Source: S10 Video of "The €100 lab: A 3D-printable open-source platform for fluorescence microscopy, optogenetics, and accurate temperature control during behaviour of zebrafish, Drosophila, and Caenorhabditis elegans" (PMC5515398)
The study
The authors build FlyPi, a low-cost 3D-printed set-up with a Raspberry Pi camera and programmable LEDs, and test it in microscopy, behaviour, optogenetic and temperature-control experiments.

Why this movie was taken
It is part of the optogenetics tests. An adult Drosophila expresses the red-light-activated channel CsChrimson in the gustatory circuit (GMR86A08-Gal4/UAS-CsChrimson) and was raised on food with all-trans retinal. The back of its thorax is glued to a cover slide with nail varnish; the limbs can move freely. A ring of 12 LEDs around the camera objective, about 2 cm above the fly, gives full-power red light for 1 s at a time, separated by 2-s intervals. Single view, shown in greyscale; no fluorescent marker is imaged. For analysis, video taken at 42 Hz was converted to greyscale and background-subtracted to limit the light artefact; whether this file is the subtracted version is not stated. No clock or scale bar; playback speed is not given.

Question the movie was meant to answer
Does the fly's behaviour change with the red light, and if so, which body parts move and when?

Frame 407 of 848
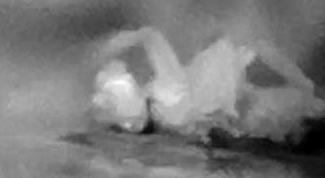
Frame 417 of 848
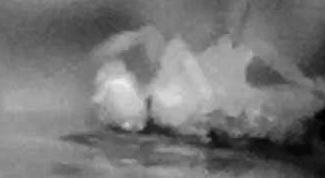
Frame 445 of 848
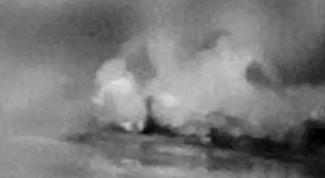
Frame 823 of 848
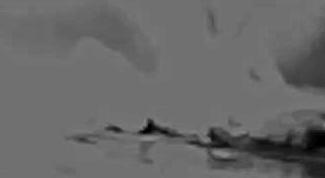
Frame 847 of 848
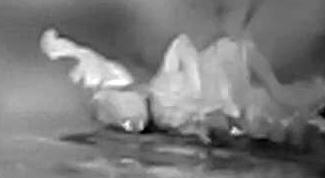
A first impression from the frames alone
Proboscis extension slows in three consecutive pulses, then recovers at the seventh. Seen: in pulses 1-3 and 7 the proboscis is already out when the onset glare clears, within about 0.3-0.4 s of onset. In pulses 4-6 it is only a blunt stub at that time and is fully out near frames 477, 597 and 713, about 0.6-0.75 s after onset. The light and its 3-s spacing do not visibly change. Inference: recovery at pulse 7 argues against plain run-down, retinal loss or monotonic habituation. The fly's state seems to gate how fast the same drive becomes movement. Pulses 4-6 follow gaps with strong limb activity and pulse 7 follows still legs, so competition between leg and feeding programmes is possible. Pulse 2 is an exception, fast despite earlier leg movement.

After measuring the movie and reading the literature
Light-driven fly proboscis extension slows, then recovers
In one glued fly given seven 1-s red-light pulses, the proboscis was out within about 0.35 s in four pulses (1-3 and 7) but took about 0.5-0.65 s in the other three (4-6); the slow ones followed busy legs, but so did one fast one, and the cause is untested.

Limits first: this is one fly and seven pulses. The test of cause cannot be run, and a test that keeps the pulses in order has only seven possible shifts and cannot give a small p value.

The light comes on seven times at even spacing, and each onset blanks the picture for about 0.2-0.3 s. When the view returns the proboscis is already out in 4 of 7 pulses (1, 2, 3, 7). In the other 3 (4, 5, 6) it is still short and unfolds afterwards. Brightness where the tip arrives rises at about 0.33, 0.34, 0.35, 0.64, 0.60, 0.51 and 0.34 s; the four fast values are upper limits. Glare is not longer in the slow pulses and is longest in fast pulse 7, so this is not an imaging effect. The slow extensions reach as far as the fast ones. The delay shrinks over pulses 4 to 6, so the recovery is graded.

I first read the slow pulses as a stall after a partial lift. A further measurement supports that at best in pulses 4 and 5; pulse 6 is almost at rest when the view returns. A late start is equally possible, since the true start is hidden.

The cause is untested. Legs were active before 3 of 3 slow pulses but also before fast pulse 2. Latency correlates with prior leg motion (rho 0.64-0.82), with p values of 0.017-0.069 only if pulses are independent. Forelegs are seen over the head before the slow pulses. Movement in that zone separates slow from fast over 0.5-1 s, but I chose it after looking, it fails over 1.7 s, and another grouping is separated equally well. During the light itself the legs move less in the slow pulses, which speaks against competition continuing through the delay. The forelegs look clear of the proboscis in parts of pulses 4 and 5 while it is still short, so simple obstruction is unlikely there. Monotonic fatigue does not fit pulse 7. Leg state (about 40%) and a drift unrelated to the legs (about 38%) are nearly even.

The source text calls the response reliable. Fig 5H shows the late rises in pulses 4-6 without comment and stops before the seventh; S1 Fig is unrelated. The nearest paper opened, PMC5315463, gives the extension sequence and small timing differences. What is left as new is a small description, worth a repeat but not a conclusion.

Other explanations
1. Slow drift of excitability, adaptation with partial recovery, or chance serial variation, unrelated to the legs (~38%). For: slow pulses are consecutive; latency then falls 0.64, 0.60, 0.51, 0.34 s; order-preserving test uninformative. Against: abrupt change between pulses 3 and 4 at the same spacing.
2. Mechanical obstruction by a foreleg (~14%). For: foreleg over the head before onset, and at frame 703 about 0.3 s into pulse 6. Against: in pulse 5 (583-591) and pulse 4 (467-469) forelegs look clear while the proboscis is still short. So 2 of 3 slow pulses speak against it; hidden or out-of-plane contact, or obstruction in pulse 6, is possible.
3. Monotonic habituation, run-down or retinal loss (~3%). Against: pulse 7 as fast as pulse 1; full reach in 4-6.
4. Glare, exposure or display artefact (~2%). Against: glare timing; short proboscis visible after clearing.
5. Variation in actual LED output (~3%): not measurable in a background-subtracted, possibly auto-exposed film.

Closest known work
Nearest opened: PMC5315463 (passages): proboscis extension in a fixed order, 4 of 93 stimulations deviating, small timing differences between flies. Same: stepwise extension and some timing variation. Differs: passages returned do not relate timing to leg activity or show slowing and recovery over pulses.
PMC12745933 (passages opened): flies alternate grooming and feeding, sometimes do both; one neuron group lowers grooming and raises proboscis extension; cites Mann et al. 2013 for feeding against locomotion. Same kind of competition; no pulse-by-pulse latency.
PMC3384023 (passages opened): habituation to repeated sucrose with occasional resumed responses. Scores whether the fly responds, not how fast.
PMC4068981 (passages opened; abstract opening): hugin neurons suppress feeding output and promote locomotion; all its experiments are in larvae.
Mann et al. 2013 (Neuron): not available in the searches, not opened; cited in PMC12745933 and PMC9292995. That it concerns leg mechanosensation suppressing extension is memory, and it may already cover this.
Left as new: only the description of a transient slowing with full reach and return at pulse 7, in one fly, with an uncertain leg association.

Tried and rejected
Wide-crop threshold merged haze with the head and gave false distances; replaced. Some distances stay wrong under glare or a crossing leg (pulse 3, +28 and +32) and were not used. Longer glare in 4-6: rejected. Leg motion as a clean separator: rejected by pulse 2. Head-zone motion as a unique separator: not upheld by the scan of 35 groupings or at 1.7 s. Stronger leg motion during the light in slow pulses: opposite found. Stall after partial lift in all slow pulses: withdrawn, pulse 6 is near rest at +16. The ray measurement is noisy (rest SD 3.2 and 4.4 px for 'up' rays in pulses 5 and 6; a crossing leg or proboscis motion shifts some control values). No paper passage read related latency to leg state pulse by pulse.

